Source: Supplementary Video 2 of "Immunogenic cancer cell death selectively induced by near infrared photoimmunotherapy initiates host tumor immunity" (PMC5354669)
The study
The authors use near-infrared photoimmunotherapy, in which an antibody carrying the light-absorbing dye IR700 binds a cell-surface target and is then activated by near-infrared light. They study how cultured cells respond.

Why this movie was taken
To follow 3D cell shape around a short light exposure (5 s, 700-950 nm). The cell is a 3T3-HER2 cell (NIH3T3 mouse fibroblast line expressing HER2), incubated for 24 h with trastuzumab-IR700. Imaging is label-free low-coherence quantitative phase microscopy; the yellow-green rendering shows reflectivity, with strong scattering from the plasma membrane, and is not a fluorescent marker. Top: oblique 3D view over a grid. Bottom: side view above a baseline. Scanning depth for volume stacks is 16.4 µm, so the top of a tall object may be cut off. The printed clock runs from -60 to 516 s, about 12 s per frame; zero is presumably light onset (not stated). Scale bars 20 µm.

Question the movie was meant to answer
Does the cell's shape or volume change around a brief light exposure, and if so, when and where?

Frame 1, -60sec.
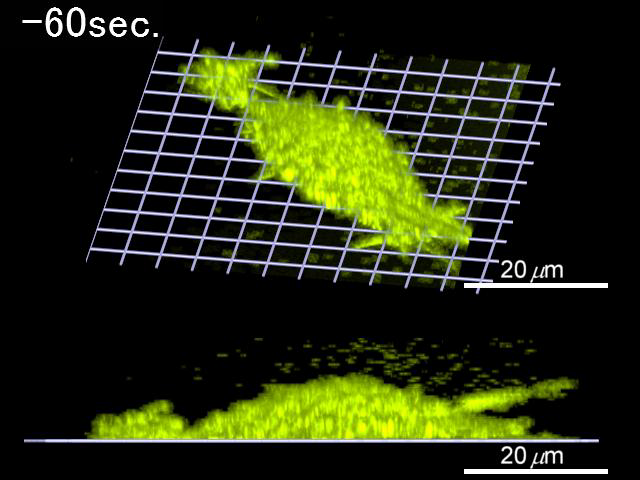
This is a living fibroblast, spread and attached, about a minute before the clock reaches zero. Its shape rests on a balance: actin-myosin tension and adhesions to the substrate hold it flat and elongated, while the plasma membrane and its ion pumps keep salt, and therefore water, from flooding in. The membrane scatters strongly, so the label-free reflectivity outlines the cell surface.

The cell fits that healthy state. Its spindle-shaped body tapers at both ends, lies broadly on the substrate and rises to a low dome of roughly 9 µm, with no rounded blebs evident. A narrow neck leads to a low lobe at one end, probably its own spread process, though a neighbour's edge is possible. At the other end, a thin process rises off the substrate, and short spikes along the margin are probably filopodia or retraction fibres. The rendered volume ends about 14 µm above the baseline, so the dome has roughly 5 µm of headroom in which initial swelling can be followed.

HER2 on the surface should now carry trastuzumab-IR700, some of it probably internalised after 24 h. In other work, near-infrared activation of this conjugate damages the membrane, and water influx swells and bursts cells (PMC9646249). The experiment asks whether 5 s of light is enough to upset this balance, and where.

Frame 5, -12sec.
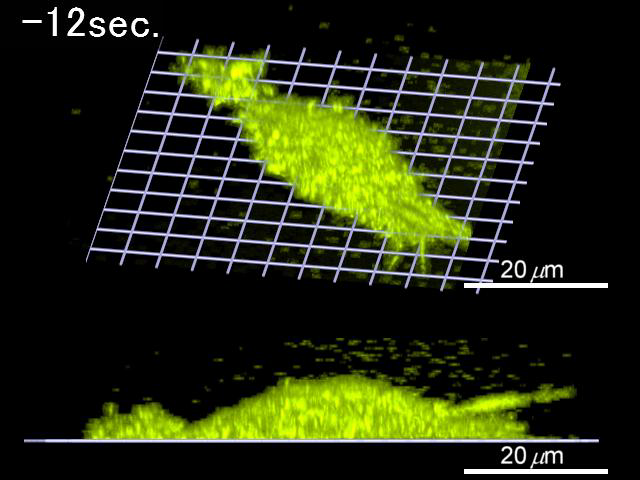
The cell is holding its volume steady in the last minute before zero: the body keeps its spindle outline, and the dome stays at about 9 µm, with no blebs or detachment from the substrate. Its membrane barrier, ion pumps and adhesions are presumably still in balance, so a day of carrying trastuzumab-IR700 does not by itself set off swelling on this timescale.

The restless part is the edge. Near the tapered end, a side spike seen at the start is gone, and slender projections several micrometres long now point in other directions. Such turnover suits filopodia, driven by actin assembly and retraction, better than retraction fibres, which usually stay anchored, though thin structures can also drop in and out of detection. The raised process persists with only slight changes in angle. The low end lobe changes its outline, and its outer edge creeps outward by a little over a micrometre between -48 and -12 s, so it is probably a spreading, actin-driven margin rather than a fixed one. A response to light must exceed this background: sustained swelling or rounding, not flickering spikes or a creeping edge.

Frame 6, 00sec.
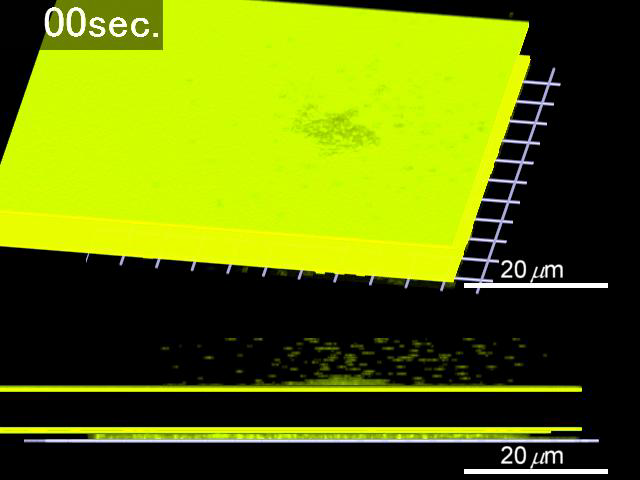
The light pulse is now reaching the cell, so IR700 bound to HER2 is probably absorbing it and starting to damage the plasma membrane. In other work, activated conjugate sheds its hydrophilic ligands, turns hydrophobic and aggregates, straining and weakening the membrane (PMC9646249); how much reactive oxygen adds is debated (PMC8177002). That chemistry is quick, whereas swelling must wait for ions and water to leak in.

The stray light swamps the detector through the cell's middle layers, about 1.5 to 7 µm up, so the bright slab is not a cellular change. Outside it, the basal layer keeps about the same length on the substrate and the apex still peaks near 9 µm, giving no sign of swelling or detachment yet. One of these regions was probably scanned just after the pulse, whichever way the scan ran. If a stack fills the 12 s interval, the blinded layers represent about 4 to 5 s, which fits a 5 s exposure, although the slab alone does not prove how long the light lasted. The flanks and raised process cannot be judged.

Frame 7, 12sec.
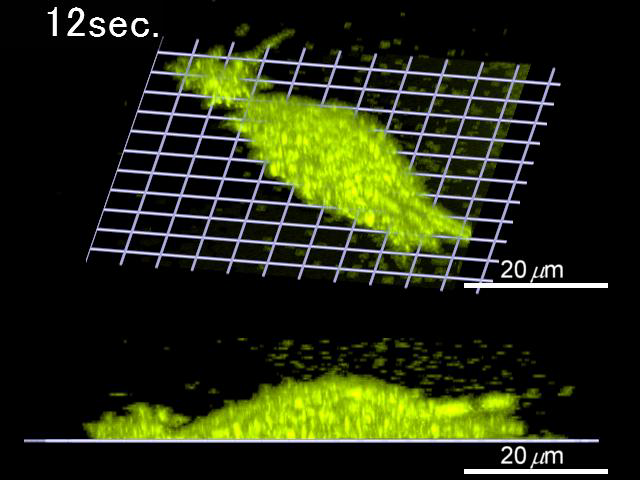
The cell has come through the pulse with its shape intact: about 12 s after zero, its spindle body still lies along the same length of substrate, the dome still peaks near 9 µm, and the narrow neck and low end lobe remain. No blebs or rounding are evident, and the raised process is again visible at the tapered end, so adhesions and cortical tension are presumably still holding.

Every layer can be read again, so the flood of light no longer blinds the detector. That agrees with a brief exposure but does not prove one, because a companion cell, apparently the one kept under continuous light, also becomes readable again after a short flash.

Any photochemical damage to IR700-bound membrane from a 5 s pulse should largely be done. Swelling is slower because ions must leak in faster than pumps expel them before water follows. The unchanged shape therefore fits either a lag after injury or a dose too small to overwhelm the cell. Small leaks would not show in the outline, so only later stacks can separate these.

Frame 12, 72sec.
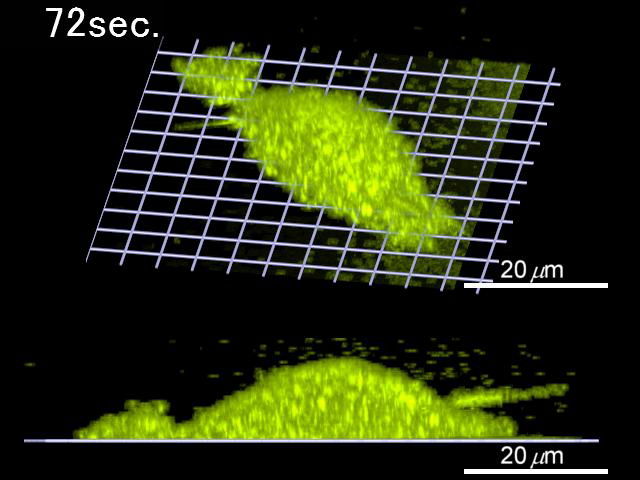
The cell is now swelling, in a graded way, about a minute after the pulse. The top of the body has climbed from roughly 9 to 11.5 µm, slightly by 24 s and clearly from 36 s on, and its profile has become a smoother, rounder dome about a fifth larger in side view. The rise is sustained, unlike the earlier edge flicker, so of the two readings left open at 12 s, a lag after injury now looks likelier than an insufficient dose.

Contraction alone could heap up the cell, but it should draw in the base. The tapered tip does pull back by about a micrometre, yet the end lobe spreads outward by one to two micrometres as a thin wedge, mostly by 36 s, and the body's margin beside the neck starts to bulge sideways. The base is therefore not shrinking overall, so added volume is the better explanation. Probably the damaged membrane leaks ions faster than pumps remove them, and water follows.

Most adhesions apparently still hold, so the freer upper surface lifts. A slender projection beside the neck has lengthened to roughly 9 µm, so actin-based protrusion probably continues there and in the lobe. The raised process stands clear of the flank. No discrete bleb or rupture is visible.

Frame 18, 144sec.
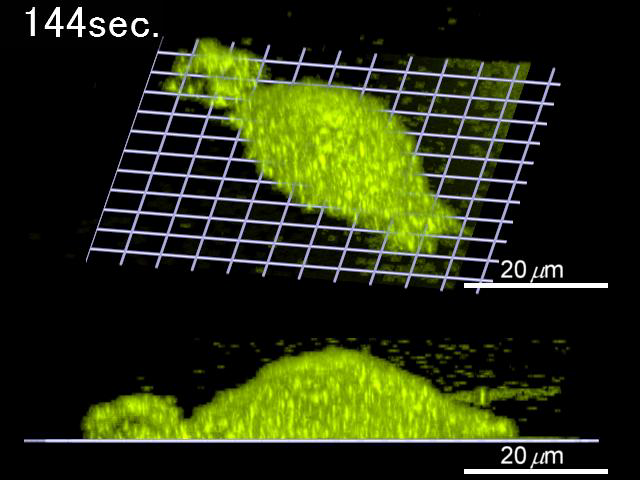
The cell is still swelling, though more slowly, and the end lobe has now joined in. The body's top climbs from about 11.5 to nearly 13 µm, mostly by about 108 s. Its tapered tip holds its place, and its margin beside the neck has bulged sideways by between one and two micrometres since the pulse, so the body gains width as well as height. Continued water entry against a still-anchored base fits this, and the slowing may reflect cortical resistance or a weaker osmotic drive.

The lobe stops spreading and rounds into a dome about 6 µm high as its outer base edge draws in by roughly a micrometre. A weakly scattering hollow appears inside, faint at about 108 to 120 s and clearer from 132 s. Scattering membrane and cytoplasm probably surround a watery compartment, as in an early bleb or balloon, but a large vacuole or the lobe folding over is possible.

The slender projection beside the neck shortens to a stub by 132 s. The raised process gains a bead at about 120 s that slides some two micrometres toward the body by 144 s. The loss of protrusions and an inward-moving bead could both come from failing actin support, with the process draining or retracting into the body, although fine structures may also drop out of detection. No rupture is visible.

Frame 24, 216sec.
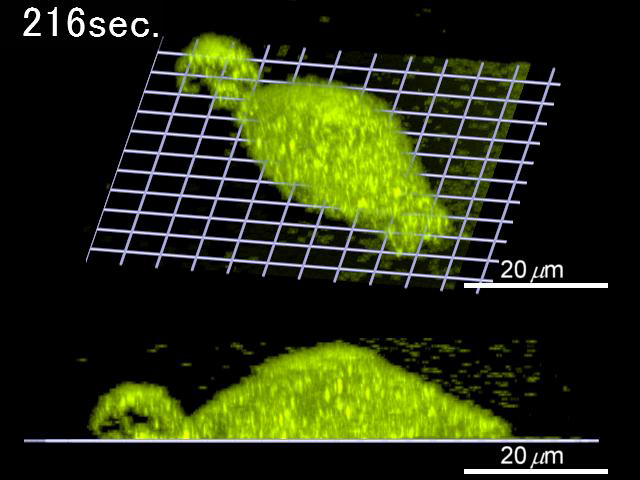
The cell is still swelling, but its ends now yield abruptly as well as its roof creeping up. The body's top rises from about 13 to 13.7 µm and the flank toward the tapered end fills out, consistent with slow water entry.

The sharpest change falls between 180 and 216 s. The raised process, still several micrometres long at 180 s, is gone in the next stack; the slender projection beside the neck, which had briefly re-extended at 156 to 168 s, is gone by 204 s; and the tapered tip then draws back by about a micrometre. The cell as a whole does not shift, so this is probably local release: weakened adhesions or severed actin support let the thin parts collapse, retract or move out of detection. Redistribution of their contents may contribute a little to the height gain.

The end lobe rises from roughly 6.5 to 8 µm while its outer edge pulls in nearly another micrometre. Its hollow persists and opens outward beneath an arched rim by 204-216 s. A fluid-filled balloon fits, since steep walls return little light, but so does a margin peeling up and curling; neither proves rupture. The body's top is now close to the roughly 14 µm limit of the scan, so further rise may be clipped.

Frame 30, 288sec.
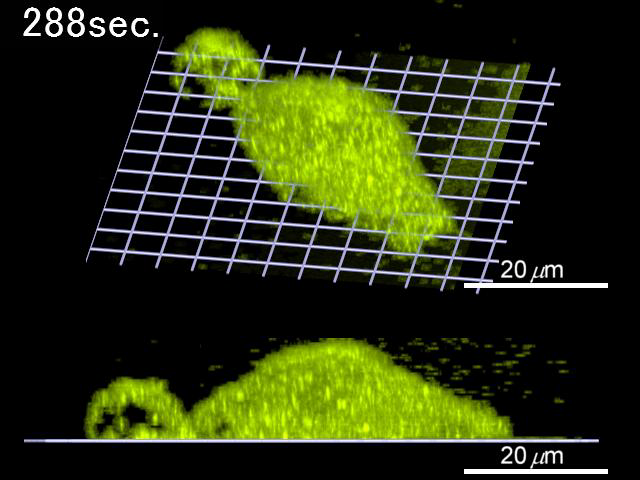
The cell is still swelling slowly, and the body has now outgrown what the scan can follow. Its top reaches the roughly 14 µm ceiling and looks flattened there by about 276-288 s, so height is now only a lower bound and a plateau cannot be inferred. The flank toward the tapered end is more informative: it fills slightly and ends more bluntly, while the base stops drawing back. Height gained without further loss of footprint favours water entry over contraction, probably because leaky membrane still outpaces the ion pumps.

The end lobe reverses direction. Its outer edge, which had been pulling in, gradually moves out by more than half a micrometre as its roof rises from about 8 to nearly 9 µm. Growth both upward and outward around a persistent hollow fits an inflating balloon better than a curling margin. The gaps in its wall may be weak scattering rather than holes.

A small, weakly scattering patch appears in the body beside the neck, possibly a new watery pocket, though it needs to persist. Rupture is not evident.

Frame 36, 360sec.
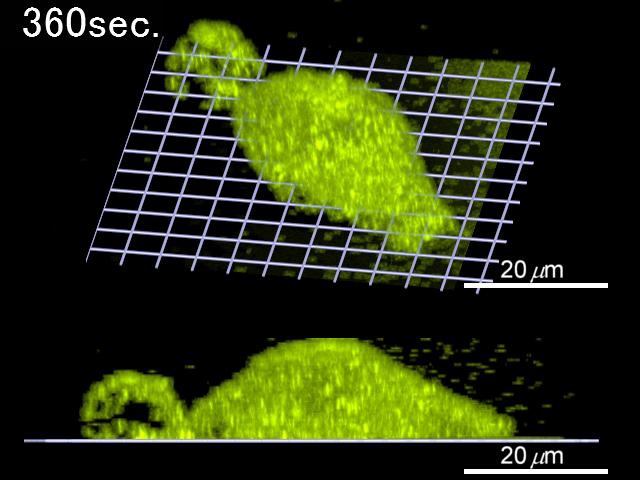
The cell is still taking up water six minutes after the 5 s pulse, so the injury outlasts the light. The body's true peak is beyond the scan, but the flat cut across its roof widens from about 4 to 8 µm. The flank toward the neck also lifts by roughly a micrometre, so the dome is probably still rising. The tapered tip keeps its place or edges slightly outward, which again argues against contraction: pumps and any membrane repair have apparently not caught up with the leak.

The end lobe keeps inflating at about its earlier pace, its roof rising from nearly 9 to about 9.6 µm and its outer edge moving out by almost another micrometre. Its hollow varies in outline but persists, while the neck stays narrow. Thin slits cross the outer wall, but a burst balloon should sag, and this one grows, so weak scattering from steep membrane is likelier than rupture.

The pale patch beside the neck varies in depth but stays at the same spot in every stack, without enlarging. That persistence makes it a real, fixed feature near the base, perhaps a small watery pocket or a place where the basal membrane has lifted, though it shows no growth so far.

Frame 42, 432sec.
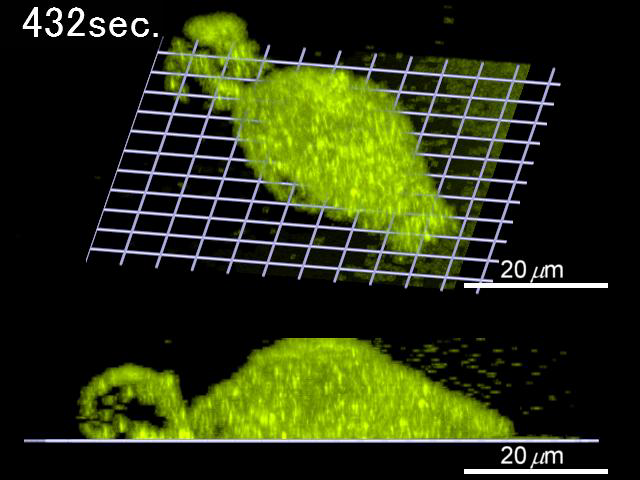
The cell is still swelling seven minutes after the pulse, with no sign that its pumps or membrane repair have restored balance. The body's clipped roof widens from about 8 to 10.5 µm, mainly toward the neck, while the tapered tip holds its place. That smaller widening need not mean slower swelling, because the cut through a rounded dome widens less for each further micrometre of rise. The flank toward the tip barely changes, so any added volume there is small.

The end lobe continues inflating, its roof climbing gradually from about 9.6 to 10.3 µm. Its upper part broadens on both sides, giving it a more balloon-like profile above a neck that stays narrow. Probably water keeps entering where cortex has weakened or detached from the membrane. A rounded cap now stands out above a patchy outer wall, as expected if the roof reflects strongly while steeper sides return little light. A small tear cannot be excluded, but continued growth shows no collapse.

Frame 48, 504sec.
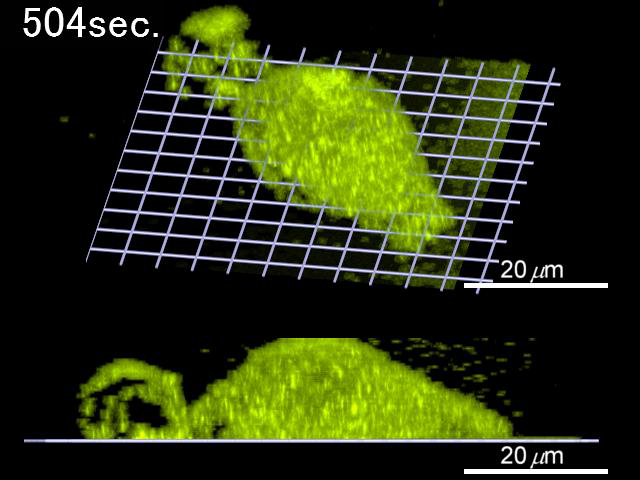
The cell is still swelling more than eight minutes after a 5 s pulse, but the clear growth is now in the end lobe. Its roof climbs gradually from about 10.3 to 11 µm while its outer edge stays put, so the balloon now expands mainly upward, perhaps because the margin is pinned or the thin roof yields most easily. The hollow spreads as a dark arc beneath the roof, leaving scattering strands inside. These may be cytoplasmic remnants or folded membrane seen through the wall. The cap looks detached only because steep sides return little light; its steady rise argues against a burst.

The body's clipped roof widens by well under a micrometre, and its tapered tip and flank hold still. Water entry there may be nearing balance with cortical tension, but the hidden peak prevents calling a plateau. The dark spot beside the neck keeps its place and, despite a paler stack at 480 s, is darker and larger by 492 to 504 s, about a micrometre across. A slowly growing watery pocket or local lifting of the base is therefore plausible. The shape shows no recovery, so membrane injury probably persists, though rupture has not appeared.

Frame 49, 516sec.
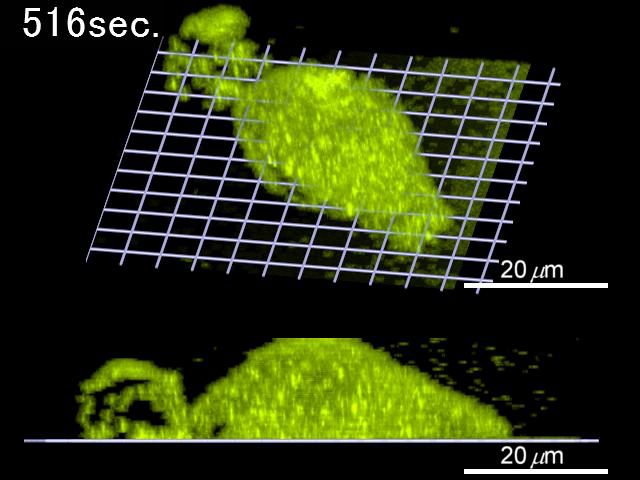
The cell holds its swollen shape over these last 12 s, neither recovering nor rupturing. The end lobe's roof stays near 11 µm and its outer edge does not move. The dark arc beneath the roof looks a little more continuous, within its usual flicker. The body's clipped roof widens by up to a micrometre while the tapered tip and flank hold still. One step this small cannot show renewed growth, but it gives no support to the idea that the body is nearing balance.

Over the whole movie, a stable cell begins to rise within about half a minute of a 5 s pulse and stays enlarged for over eight minutes, first in the body, then in the ballooning lobe, above a base that keeps most of its length and broadens slightly beside the neck. That delay and persistence fit lasting membrane leakage with water following ions. This movie has no control of its own, but a companion cell, apparently conjugate-free under continuous light, keeps its height near 10 µm for over two and a half minutes, and one apparently lit in dextran, which should oppose water entry, also stays flat. Both favour IR700-dependent osmotic swelling. The hidden peak leaves final volume and eventual bursting unknown.

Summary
A spread fibroblast stays flat because adhesions and actin-myosin tension hold its form, while a sealed membrane and ion pumps limit water entry. From -60 to -12 s this cell keeps a steady dome about 9 µm high; only its fine projections turn over and its end lobe creeps outward. The light pulse blinds the middle layers at 0 s, yet at 12 s the shape is still intact. Swelling starts slightly by 24 s and clearly from 36 s: the body reaches about 11.5 µm at 72 s, nearly 13 µm at 144 s and the roughly 14 µm scan limit by 276-288 s, and bulges sideways by about 2 µm beside the neck. The lobe spreads until about 36 s, then draws in, rounds from about 84-108 s, shows a weakly scattering hollow and balloons to about 11 µm by 504 s. Between 180 and 216 s the thin processes vanish and the tapered tip steps back, for about 2 µm of retraction in all. In other work, activated antibody-IR700 weakens the membrane and lets water in (PMC9646249), so ions and water probably leak in here. The movie shows neither recovery nor clear rupture.

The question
Yes: the cell's shape changes, and its volume almost certainly rises. The movie answers when and where clearly, but how much only partly. The stacks at -60, -12 and 12 s show no swelling, and those from 24 to 72 s show its onset. The body domes upward first, while the lobe balloons from about 108 s and is still growing late (216, 360 and 504 s). A rise with little loss of length and some gain in width favours added volume over contraction, although volume was not measured here. From 276-288 s the body's peak is cut off, so its final size and any plateau stay unknown. This is one cell without its own control. Companion cells matched by file order help: one without conjugate under continuous light and one lit in dextran both keep their height for about two minutes or more. That favours an IR700-dependent, osmotic cause, though one cell each, and no cell given conjugate but no light by this method, cannot prove it.

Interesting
1. The end lobe balloons late and becomes hollow, while the neck stays narrow. This could be local detachment of membrane from a weakened cortex, or a separate compartment. A neighbour's edge is possible but less likely: in the companion under continuous light, both ends of the spindle swell around weakly scattering regions, and in other work both ends of the long axis of 3T3/Her cells deform and burst (PMC5732807). The ballooning is fairly certain; the watery interior is not. Membrane, F-actin and cytosolic reporters would separate these.

2. The raised process gains a bead at about 120 s that slides toward the body, and the whole process is lost in one step between 180 and 192 s. The projection beside the neck goes by 204 s and the tip draws back by 216 s. Failing actin support or adhesion release could explain this sequence; the timing is clear, the cause uncertain because thin structures also drop out of detection. Live actin and membrane imaging, with and without conjugate, would test it.

3. The body swells upward over a base that keeps most of its length, broadening only beside the neck while the tapered tip retracts. Surviving adhesions may direct the expansion. The pattern is clear, the cause moderately likely. Imaging paxillin during swelling, and partly releasing adhesions beforehand, would test it. Repeating the 5 s pulse in dextran would test whether water entry drives this graded swelling too.

